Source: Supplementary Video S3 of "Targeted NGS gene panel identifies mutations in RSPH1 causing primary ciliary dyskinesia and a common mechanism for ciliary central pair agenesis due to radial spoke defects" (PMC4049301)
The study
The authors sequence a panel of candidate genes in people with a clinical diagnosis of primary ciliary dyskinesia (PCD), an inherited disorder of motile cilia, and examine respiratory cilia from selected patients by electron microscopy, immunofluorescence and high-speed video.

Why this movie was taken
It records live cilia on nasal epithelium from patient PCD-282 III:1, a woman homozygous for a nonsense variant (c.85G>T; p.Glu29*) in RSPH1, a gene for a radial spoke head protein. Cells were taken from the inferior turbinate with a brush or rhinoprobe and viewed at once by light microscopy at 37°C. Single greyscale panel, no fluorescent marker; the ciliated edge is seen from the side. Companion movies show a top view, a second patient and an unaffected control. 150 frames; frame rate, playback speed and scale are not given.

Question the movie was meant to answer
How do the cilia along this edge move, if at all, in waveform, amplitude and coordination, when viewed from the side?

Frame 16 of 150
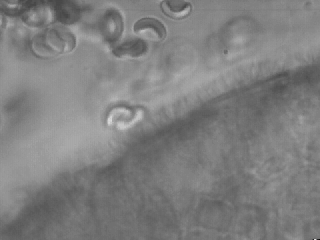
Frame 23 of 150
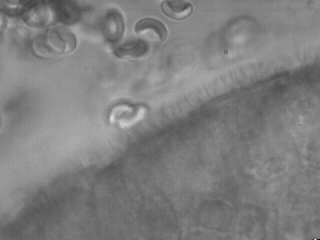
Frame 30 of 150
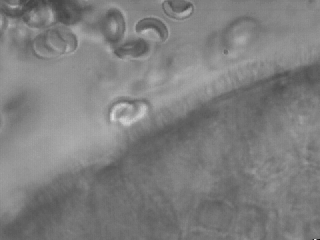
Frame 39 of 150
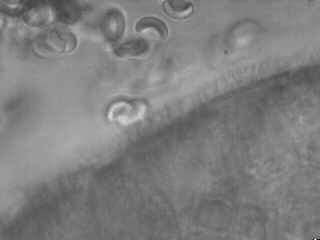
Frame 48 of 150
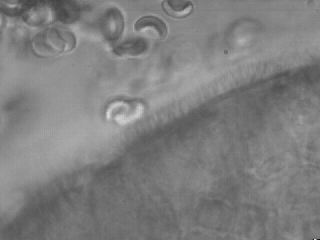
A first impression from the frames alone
The free red cells lag the curled cell by a large part of a beat, possibly too much for simple viscous fluid. Seen: in the second and third loops the curled cell reaches its limit up along the epithelium near frames 77-85 and 123-131, while the free cells reach theirs near 90-98 and 138-146, a delay of roughly 10-15 of 46 frames. Established: oscillating motion penetrates watery fluid over more than 100 micrometres at around 10 beats per second, so a cell a few red-cell diameters away should lag only slightly. The frame rate is not given, so that beat rate is assumed. Inference: the outer layer may be coupled through a viscoelastic mucus gel, or the free cells may follow other ciliary patches that beat at another phase, including cilia above or below the focal plane. The lag might therefore read out mucus mechanics or the phase map.

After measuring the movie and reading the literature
Floating blood cells trail a cilia-borne cell
Beside an airway edge from a woman with a cilia disorder, six floating blood cells trail a blood cell riding on the cilia by up to a third of a beat, partly because that cell runs ahead of the edge as a whole; why the rest of the delay seems to grow over three beats cannot be told from this movie.

The first question is whether floating red cells really trail the red cell carried on the cilia. They do, in part. In six of ten tracked free objects the loop-2 and loop-3 minima come 8-10 and 14-17 frames late, in a beat of about 47 frames. The others differ: one out-of-focus cell keeps a lag near 4-7 frames at its minima, and a faint object on the left shows none.

Two tests went against the explanation I first preferred, a steady slip between patches of different beat rate. The lag looks as if it grows: loop-1 minima are within 3 frames, and rotary lag rises in eight of ten objects under every setting tried. Yet four of the six already lag by 8-10 frames at the first maximum, and no object exceeds a fixed-lag null at p<0.05 (0 of 10). Nor does the visible edge show the change. Its summed motion stays 6-9 frames behind the curled cell throughout, while the six free cells move from ahead of that sum to behind it.

What stands is more modest. The curled cell leads the edge as a whole, so about half of the late delay comes from taking one local patch as the clock. Free cells correlate with edge-wide motion (0.59-0.86 in nine of ten; surrogate p<0.05 in eight of ten, uncorrected and not independent), whereas the curled cell tells almost nothing about six of them at zero lag. This fits many patches at different phases, some probably out of focus; the out-of-focus part is inference. Zero-lag regressions did not generalise.

The remaining 6-9 frames late in the movie exceed the 1-2 expected for water, if the paper's mean 11.4 Hz and my assumed scale hold. A mucus-gel delay is therefore not excluded. Absence of a height trend in eight objects argues mildly against it. A transient or slow drift over three beats is also possible.

No companion movie settles it. S4 has one tuft-borne body beating faster than five free ones, but its lag was not tested; the control has no trackable particle. The paper calls these cilia uncoordinated and does not discuss floating cells in the passages found; figures 3 and 4 show structure and protein only. Frequency patches and flagellar slips are known. The delay is real, largely expected, and its cause cannot be told from this movie; a longer recording with beads in saline at several focal planes would decide.

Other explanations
R1. Viscoelastic mucus delay, about 20%: not excluded. For: 6-9 frames remain behind the edge sum late in the movie in six cells, above the 1-2 frames expected for water at assumed 20-40 um (inference). A constant lag cannot be rejected. Against: no trend with height in 8 objects, and the six are ahead of the edge sum early on.

R2. Slow drift, start-up transient, irregular beat or chance in three loops producing the growth, about 15% as the main account (it may add to any other). For: null p 0.052-0.142 and flat third maximum in cup162. Against: sign holds under 12 analysis settings in 8 of 10.

R3. Geometry of one elliptical source with no delay, about 5%. In-sample velocity R2 0.25-0.56, cross-validated -0.50 to 0.16 in seven objects. Favoured for blur243 (displacement R2 0.86) and partly cup162 (0.64).

R4. Plain viscous delay, about 3% as main cause: 1-2 frames expected.

R5. Stage or tissue recoil, about 2%: 0.1-0.2 px; subtraction leaves eight objects' lags.

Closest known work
Nearest opened: PMC9940908 (passages): zebrafish nose cilia beat in frequency patches, so synchrony is local. Same: neighbouring patches differ. Differs: fish, no tracer or lag. Left as new: only a description of free red cells trailing a tip-borne cell in one RSPH1 movie.
PMC3973360 (passages): paired algal flagella lock, slip and drift over thousands of beats. Same: changing phase between oscillators. Differs: no passive tracers; far longer records.
PMC5510807 (passages): bead tracking near nasal ciliated edges. Differs: mean transport.
PMC5510810 (passages): in its model the oscillatory part matters only very close to a coordinated edge. Differs: model, no lag measurement; our cells oscillate at up to 168 px from the edge.
PMC4113993 and PMC4518617: abstracts only.

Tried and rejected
My first version claimed phase slip between 47.5 and about 53 frame oscillators; withdrawn as a firm claim after a check. Edge sum as the driver of the growing lag: contradicted. Zero-lag one- and two-source regressions: fail cross-validation. Lag versus height: no trend. Speck near (225,52) dropped as static control because its box includes a moving cell. S1 lag: too coarsely sampled.

